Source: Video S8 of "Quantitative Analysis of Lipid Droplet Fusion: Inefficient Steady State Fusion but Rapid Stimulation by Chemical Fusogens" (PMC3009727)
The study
Lipid droplets are stores of neutral lipid bounded by a single phospholipid layer. The authors film them in living fibroblasts and adipocytes, with and without various drugs, to ask whether and how droplets interact, and how their size, number and surface behave.

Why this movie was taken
It is part of the close look at the droplet surface in drug-treated cells. A mouse 3T3-L1 adipocyte expresses perilipin A-YFP (Plin A-YFP), a marker of the droplet surface, not of the lipid core. The caption gives the treatment as 50 µM SR 59230A, a β3-adrenergic receptor antagonist; the main text cites this movie beside a panel treated with H-89, so the drug is slightly uncertain. When the drug was added relative to the first frame is not stated. Single panel, fluorescence, apparently shown in inverted grey (darker = more YFP). One frame per 10 s; printed clock 0 to 15 min. Scale bar 20 µm. The nucleus is labelled in the first frame.

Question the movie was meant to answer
What happens, if anything, to the droplets and to the surface marker on them over time under the drug?

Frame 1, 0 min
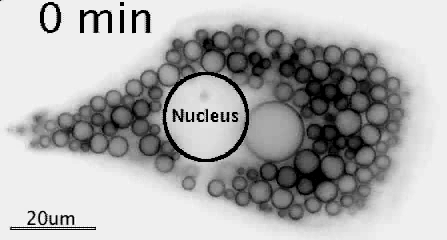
This adipocyte stores energy as triacylglycerol in many separate lipid droplets, each an oil core bounded by a phospholipid monolayer and coated with perilipin A. From other work, perilipin restrains lipolysis at rest. β-adrenergic signalling raises cAMP, and PKA then phosphorylates perilipin and hormone-sensitive lipase, freeing CGI-58 to activate the lipase ATGL. Blocking β3 receptors, or PKA if the drug was H-89, should therefore favour storage. Both drugs are also amphiphilic amines, so a direct effect on the monolayer is possible. The movie tests whether droplets stay separate and keep their coat.

At this point the store looks intact. Over a hundred round droplets, mostly about 3–6 µm wide, pack the cytoplasm around the nucleus and into the tapered end of the cell, with one of roughly 13 µm beside the nucleus. Plin A-YFP traces smooth, closed rims, so the coat appears continuous at this resolution. Many neighbours touch, yet they remain spherical with distinct outlines, and no joined or dumbbell-shaped pair is evident, so contact alone has not merged them. Some droplets and crowded regions carry more signal, through denser perilipin or droplets overlapping in depth. Because drug timing is unknown, this may not be an untreated baseline.

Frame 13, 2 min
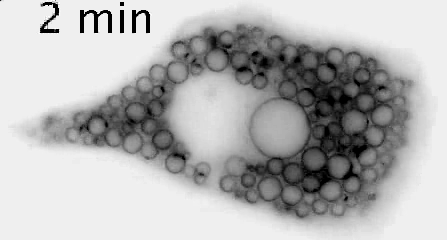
The perilipin coat is starting to lose its even distribution while nearly all droplets stay separate. Between about 1 and 2 min, Plin A-YFP gathers into dense caps and spots on several droplets, most clearly small ones beside the nucleus and in the cell's tapered end, often where neighbours meet. Their remaining rims stay round but look thin or grainy. This probably reflects perilipin moving sideways within the monolayer and clustering, as an amphiphilic drug entering the surface might cause. Protein squeezed into contact zones, or tiny droplets lying on larger ones, could look similar.

The focal plane jumped about 30 s in, perhaps when drug was added, so blurred crowding and the large droplet's slightly wider, sharper outline are not evidence of growth. The caps sharpen as focus returns, and comparably sharp rims lacked them at the start, so defocus alone does not explain them.

A first small merger appears just before 2 min. In the tapered end, a 2 µm droplet vanishes within 10 s and its 3.6 µm neighbour widens only slightly, as so small an added volume predicts. A dense perilipin cap had marked their contact for over half a minute, so here patching preceded coalescence.

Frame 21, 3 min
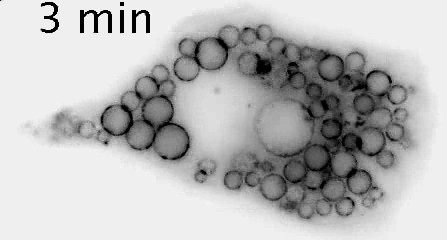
The droplets are now coalescing widely: the adipocyte is pooling the same stored oil into fewer, larger droplets. It is clearest in the tapered end, where one droplet beside the nucleus goes from about 4 to 8 µm in several steps. In one step, a neighbour of about 5 µm vanishes within 10 s as its partner of nearly 7 µm enlarges to about 8 µm, roughly the volume expected from merging. Such jumps fit open fusion better than lipid transfer between docked droplets, which in other cells can take hours to finish (PMC4755750), and focus shift alone would not produce them. Products are already round by the next frames, as surface tension would dictate.

Mergers follow perilipin patching and occur among touching droplets, so the monolayer has probably been destabilised, perhaps by the amphiphilic drug. Elsewhere, shortage of the phospholipid phosphatidylcholine lets droplets coalesce in a similar way (PMC10866454). Merged droplets carry denser, broken Plin A-YFP arcs, plausibly because fusion reduces surface area and crowds the protein. The largest droplet has not grown, but its rim has become beaded.

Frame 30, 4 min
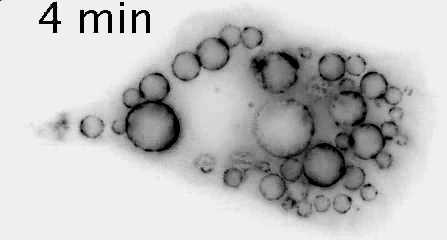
Coalescence is now spreading through the adipocyte and feeding on its own products. In the tapered end, three touching droplets of about 6.5 µm become one of nearly 10 µm within 10 s. A minute later this takes in an 8 µm neighbour, again within 10 s, to reach roughly 12 µm. Each product is close to the combined volume of its parents, which supports fusion with little oil lost. Smaller neighbours also merge, and droplets of 8–10 µm replace crowded groups on the far side of the nucleus.

The three-droplet merger should remove about 30% of the total surface, so the perilipin has less area to occupy; its dense rim fits that. After the second merger, a thick Plin A-YFP crescent persists on the side where the partner joined, suggesting that the coat mixes more slowly than the oil rounds up.

Some touching pairs beside the nucleus remain separate, and the original largest droplet does not grow. Contact therefore permits fusion without ensuring it, probably because local monolayer failure is chance-dependent.

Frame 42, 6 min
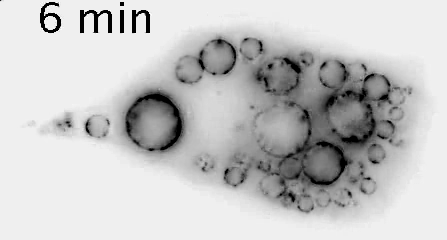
Coalescence continues, now joining droplets that are themselves products of fusion. Beyond the nucleus, one of two droplets of about 8 µm first enlarges to over 9 µm as small neighbours vanish. The pair then merges into one of about 10.5–11 µm, close to their combined volume. The merging pair forms a lobed body, with Plin A-YFP clumps near the former boundary, and takes tens of seconds to round up. Bare oil should relax much faster, so a crowded, stiff protein coat probably resists, although overlap in depth could mimic lobes.

In the tapered end, the 12 µm droplet takes in its attached neighbours, gaining little diameter because they add little volume. Its dense Plin A-YFP crescent now covers the side where these newest partners joined, again suggesting slow mixing of the coat.

Perilipin is also breaking into beads without fusion: the original largest droplet has not grown, and several small ones near the cell margin have rims reduced to spots, partly perhaps through defocus. Patching therefore probably reflects a cell-wide change in the monolayer, with fusion crowding adding to it.

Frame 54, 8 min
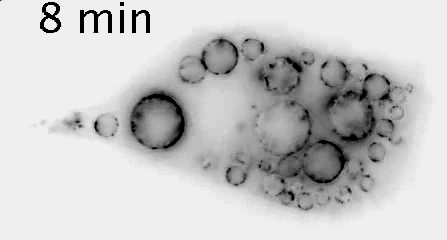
Coalescence has almost stalled: over these two minutes I can follow no clear merger, and every large droplet keeps its size. Several touching pairs, including a 6 and an 8 µm droplet beside the nucleus and a 5 and a 9 µm pair on its far side, stay separate despite broken perilipin rims. Patching is therefore not enough to cause fusion. Perhaps the easily destabilised contacts have been used up, or dense coats now protect the survivors.

The 12 µm droplet's Plin A-YFP crescent and the arc on its small neighbour hold their positions. Such persistence suggests clustered, poorly mobile protein, so the slow mixing I proposed earlier may be only part of the explanation.

The tapered end is steadily retracting. Its outermost droplets move about 2 µm toward the nucleus and the 12 µm droplet under 1 µm, while those at the far margin barely move, so this is not drift. Cortical contraction or loosened adhesion could cause it; whether the drug does is unknown.

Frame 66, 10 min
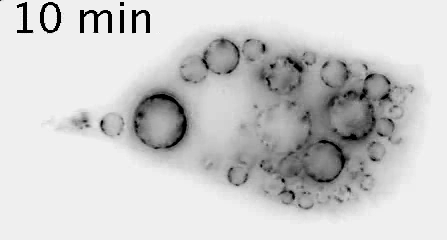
The store remains in its stalled state, with no clear merger, while the perilipin coat keeps breaking up. The original largest droplet keeps a 12–13 µm outline, but its rim is now sparse beads with long gaps. Its oil core has therefore not visibly shrunk enough for lipolysis to explain the loss of coat signal. Perilipin probably keeps clustering in the monolayer, or some leaves it; bleaching or a slight focus change could add to the fading.

Beside it, the 5 µm partner of the 9 µm droplet loses its crisp rim and becomes a hazy patch. Fusion should widen the larger droplet by about 0.4 µm, yet it does not grow, so movement out of focus or coat loss is likelier. The 6 and 8 µm pair also still touches without merging, again showing that a patchy coat alone does not trigger fusion.

The dense patches on the 12 µm droplet and its small outer neighbour stay in place, supporting poorly mobile perilipin clusters. The tapered end retracts further, its tip and the small droplet by about 1.5 µm and the 12 µm droplet by about 0.5 µm. The gap between the two droplets narrows without closing.

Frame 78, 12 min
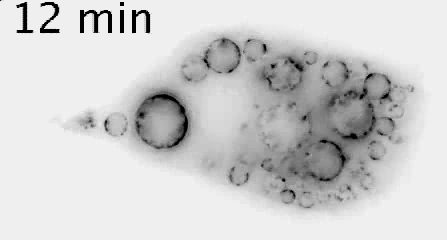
Fusion remains stalled while the perilipin coat continues to fragment: I can follow no clear merger, and the large droplets hold their diameters. The 9 µm droplet beyond the nucleus loses continuous Plin A-YFP on the side facing its hazy partner but does not widen, so opening of the coat there has not visibly pooled their oil. Several small droplets near the cell margin also go from thin rims to isolated dots. Bleaching or slight defocus may contribute, but bleaching alone would dim rims evenly rather than leave sharp clusters separated by gaps. Further clustering fits better, with some protein perhaps leaving the surface.

The 12 µm droplet keeps its dense rim, and its clusters and the small outer neighbour's arc stay in place, again suggesting poorly mobile protein.

The tapered tip retracts about 2 µm, the small droplet about 1 µm and the 12 µm droplet only about 0.3 µm. This gradient indicates local shortening of the process, which is bringing the two droplets closer, though they still do not touch.

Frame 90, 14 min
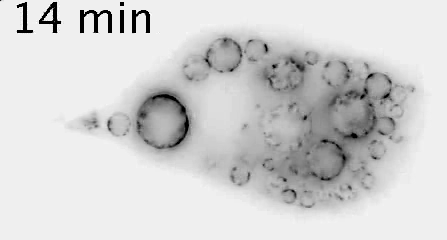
The adipocyte has settled into a fusion-resistant state: I can follow no clear merger, and no droplet grows while coats thin further. The 6 and 8 µm pair beside the nucleus has now stayed in contact for about six minutes with broken perilipin rims and unchanged sizes, strengthening the case that patching and contact are not sufficient for fusion.

Plin A-YFP on the original largest droplet thins to a few isolated beads, some lying inside its former outline, so its edge can no longer be measured. Because the marker reports only the coat, this shows neither that the oil is retained nor that it has been lost. Further clustering, protein loss, bleaching or a focal plane sliding off the droplet's equator could all contribute.

On the 12 µm droplet, the dense arc and side clusters keep their places, though one cluster softens, consistent with poorly mobile perilipin.

The tapered end still shortens, but more slowly. Its tip moves about 1 µm and the small droplet about 0.5 µm. The 12 µm droplet's shift of about 0.3 µm is shared by several droplets elsewhere, so it is probably drift. The gap between the two narrows without closing.

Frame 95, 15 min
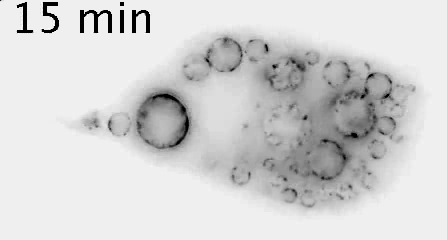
The adipocyte ends the movie in the same fusion-resistant state, with its oil pooled into fewer, larger droplets under a broken perilipin coat. Over this last minute no pair merges and the large droplets keep their diameters. The 6 and 8 µm pair beside the nucleus is still touching. On the 12 µm droplet, the Plin A-YFP arc and side clusters hold position, and retraction of the tapered end has nearly stopped.

Small closed rings, about 3 µm wide, become clearer within the outlines of two beaded droplets, including the original largest, while some rims near the far margin fade. A slight focus change revealing small droplets above or below fits better than new droplets forming. Some spots I read as perilipin clusters on these large droplets may therefore be coats of overlying small ones; patches on isolated droplets still support true clustering.

The sequence, patching and then a burst of fusion, suggests monolayer destabilisation, but without a control the movie cannot assign it to receptor or PKA blockade rather than a direct drug effect.

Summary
This adipocyte stores oil in many droplets, each bounded by a phospholipid monolayer carrying perilipin. At 0 min over a hundred mostly 3–6 µm droplets lie packed together, touching but separate, with smooth Plin A-YFP rims. From about 1 min perilipin gathers into caps and spots, often at contacts, and a first small pair merges just before 2 min. From then to about 6 min touching droplets coalesce in jumps, many completed within 10 s, and the products fuse again. In the tapered end this yields one 12 µm droplet. Followed products match their parents' combined volumes to within about 6% in diameter, so the oil is pooled rather than consumed. From 6–8 min onward I can follow no clear merger, although some droplets still touch. Coats continue to fragment to 15 min, even on the original largest droplet, which never visibly fuses; by the end its rim is too sparse to show its size. The likeliest mechanism is a destabilised monolayer that lets contacts fail, with fusion then crowding perilipin onto less surface. Why fusion stops is unknown.

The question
Under the drug, droplets fuse into fewer, larger ones and their perilipin coat becomes patchy. The movie answers this descriptive question clearly: compare 0, 3 and 8 min for fusion, and 8, 12 and 15 min for coat fragmentation without further growth. The stepwise, volume-matching mergers around 3–6 min argue against slow lipid transfer or focus shift, although lost focus probably hides some small droplets. In the paper's close-up of a Plin A-YFP adipocyte given SR 59230A, perilipin also gathers at contacts before droplets fuse, and its brightfield movies with SR 59230A or H-89 show fusion without relying on the fluorescent marker. Coat loss is less certain: total signal falls by about 30% from 8 to 15 min, so bleaching and defocus contribute, but isolated rims also become more uneven, which bleaching alone would not cause. The cause is not answered: without an untreated adipocyte or known addition time, this cell cannot separate receptor or PKA inhibition from a direct amphiphile effect.

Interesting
1. Fusion stops while touching pairs persist, notably the 6 and 8 µm pair from about 8 to 15 min. Fragile contacts may be used up, or crowded coats may protect survivors. The stall is fairly certain, its cause is not. Test: push surviving droplets together with optical tweezers, with and without perilipin, or add fresh drug.

2. Perilipin clusters on the 12 µm droplet hold position for minutes, suggesting poorly mobile protein; in the paper's close-up movie a crescent left by fusion also persists for minutes. I am moderately confident, since small overlying droplets can mimic clusters. Test: FRAP with z-stacks, alongside a phospholipid dye and another coat protein, to show whether the whole monolayer or only perilipin patches.

3. The tapered end retracts steadily from about 6 min, as fusion is ending: between 8 and 15 min its tip moves 4–5 µm toward the nucleus, while far-margin droplets move about 0.5 µm or less. Some cells in the brightfield drug movies also round up, more slowly. Retraction is clear; contractility, weakened adhesion or toxicity could explain it. Test: vehicle controls, actin and adhesion markers, myosin inhibition and drug washout.

